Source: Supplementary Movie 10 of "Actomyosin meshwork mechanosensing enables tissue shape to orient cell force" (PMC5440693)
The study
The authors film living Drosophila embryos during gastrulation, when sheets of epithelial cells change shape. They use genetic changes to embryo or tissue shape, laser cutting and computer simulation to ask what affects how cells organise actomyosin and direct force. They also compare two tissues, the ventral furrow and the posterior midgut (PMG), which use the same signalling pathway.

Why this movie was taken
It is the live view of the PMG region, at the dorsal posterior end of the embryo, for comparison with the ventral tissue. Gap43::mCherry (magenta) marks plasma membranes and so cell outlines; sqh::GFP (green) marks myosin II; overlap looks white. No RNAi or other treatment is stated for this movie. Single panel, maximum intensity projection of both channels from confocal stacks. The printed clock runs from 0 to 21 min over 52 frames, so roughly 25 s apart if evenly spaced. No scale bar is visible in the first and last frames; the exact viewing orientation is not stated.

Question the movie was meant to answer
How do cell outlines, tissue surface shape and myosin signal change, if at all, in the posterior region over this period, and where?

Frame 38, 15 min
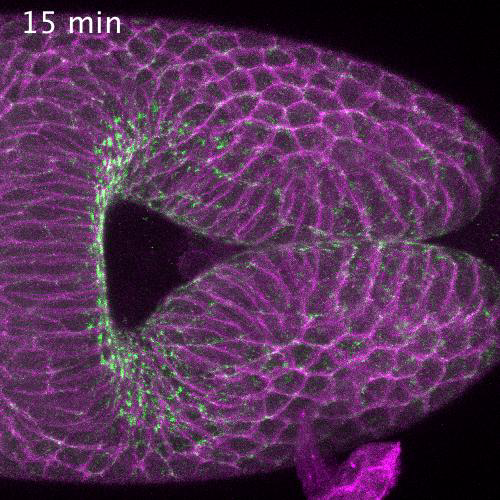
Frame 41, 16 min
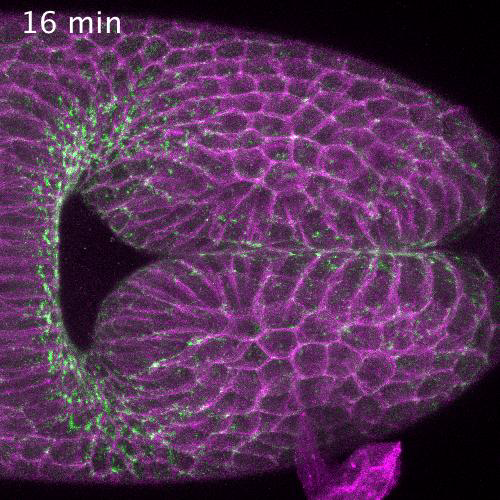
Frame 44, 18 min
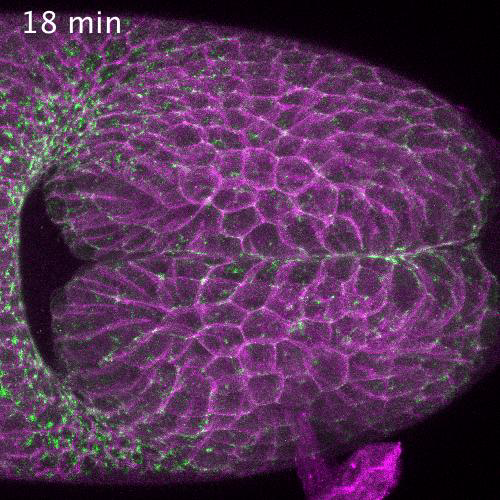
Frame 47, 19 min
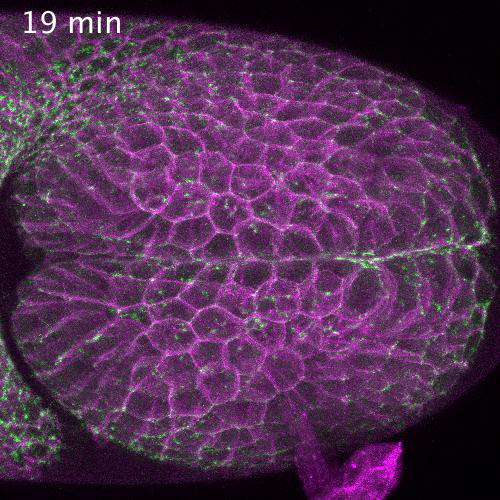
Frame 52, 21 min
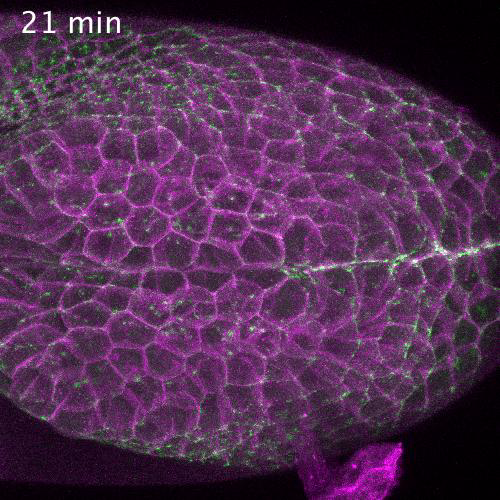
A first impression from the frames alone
Myosin changes sharply along the seam at a landmark that moves with the tissue. Seen in frames: the pole-end part of the seam carries a bright myosin line that begins at a cluster of foci, whereas the seam ahead is faint and bordered by low-myosin cells. The cluster travels headward with nearby cells, and the bright part is angled slightly relative to the rest. Inference: the step may be the junction between the closed ventral midline and a pocket-derived crease, two contacts with different origins that look like one seam. The angle may reflect the left-right drift or surface curvature.

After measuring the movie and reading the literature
Myosin line along tail seam has sharp front
In one fly embryo, the seam between two folds near the tail ends up bright with the motor protein myosin only in its rear part, because over about three minutes the front part faded while the rear part brightened; why is not tested.

What cannot be tested comes first: the movie carries no tissue-identity marker and is a maximum projection of one embryo, so the step below is seen but its cause is inferred.

After the midgut pocket and pole cells sink in, two lobes close over the cleft and the germ band rolls over the tail. Their seam ends the movie in two different halves. The pole-end half carries a bright myosin line beginning at a cluster of foci; the half nearer the retreating pocket looks close to ordinary membrane. Seam myosin is higher in the pole-end window in 8 of 9 frames, and relative to membrane in 7 of 9, clearly in the last five. At frame 51 the excess is 14 ahead and 66 behind. Background is equal on both sides and saturation negligible.

Two parts of the observation need correcting. There is no step at frames 43-44: at 44-45 the myosin-to-membrane ratio is similar or slightly higher ahead, and foci line the contact. The step builds mainly over frames 46-49 as the front part fades and the rear brightens. Nor is the front locked to neighbouring cells: foci slip poleward about 25-30 px through frame 49, then hold. That partly meets the first reader's own refutation test, although depth parallax could produce it. The bend is real but small, 0.6-8.4 degrees.

What is it? In the one control ventral view available, the closed midline is myosin-rich along its visible length, two to four times ordinary membranes, so the bright line could be the back end of that midline carried over the pole. But that control midline is patchy, so unevenness alone does not show two tissues. The dim part runs into the pocket opening, resembling the published triangular keyhole of the hindgut primordium, where the ventral furrow meets the involuted midgut. I put two contacts at about 45%, one contact losing myosin or patchy at 30%, and a depth effect at 23%. Ahead, green more than halves while membrane does not fall, which argues against simple loss of focus without excluding hidden apical myosin.

The source paper's text passages, Figure 6 and supplement text concern pocket constriction, rings and tension; supplementary pages S2 and S7 were read, not viewed. Mesectoderm papers describe midline sealing and later flanking cables. I found no report of the step. None of four other movies shows this view. Single-minded and Brachyenteron labels with unprojected deep stacks in several embryos would settle it.

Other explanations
(1) One contact of a single origin that loses myosin progressively after closure, or is simply patchy (about 30%). FOR: both parts start alike, ahead fades towards membrane baseline, front slips poleward f45-49; control midline is patchy. AGAINST: the front then holds f49-52, and the pole-end part strengthens (44 to 66).
(2) Depth or viewing geometry (about 23%): apical myosin ahead lies in a groove below bulging lobes and outside the projected stack, while the pole-end seam is flush. FOR: maximum projection over a curved pole; membrane also rises at the pole-end seam (37 to 48, f45 to f51); seam foci there may move slightly slower than flanks. AGAINST: membrane ahead does not fall (27 to 35) while green more than halves (36 to 14). Membrane spans the cell height and apical myosin does not, so this is not excluded.
(3) Bleaching, display or saturation artefact (under 3%): band background is nearly equal and stable on both sides.

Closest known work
Nearest: PMC12478147 (passages opened). Same place and stage: hindgut ring deforms to a triangular keyhole, with the ventral furrow meeting the involuted midgut. Differs: nuclei and Byn tracking; no myosin seam in the passages read; the internal keyhole is left for future work. What is left as new is only the myosin step and its timing, in one embryo.
PMC12951602 (opened): contralateral mesectoderm cells meet and seal the midline; cables form at the flanking mesectoderm-ectoderm boundary after mesectoderm division and later disassemble. Different interface and later stage.
PMC11081494 (passages opened): mesectoderm cells adhere at the midline and may hold tension; midline cells excluded from analysis.
PMC4636290 (passages opened): posterior views with E-cadherin; mesectoderm excluded.
Titles and openings from 8 searches showed no report of the step.

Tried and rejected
Free seam tracing with step fitting wandered off the seam and was replaced by hand-seeded tracing. The two-level front fit is noisy before f49. 'Only more membrane signal' was rejected by the ordinary-membrane control. Bleaching and saturation rejected. A fixed-image-window test (x 330-400) was confounded by different tissue passing through, and green there varied only 45 to 69. Strict co-movement of the front was rejected through f49. Whole-seam shear against flanks was not supported ahead of the step.

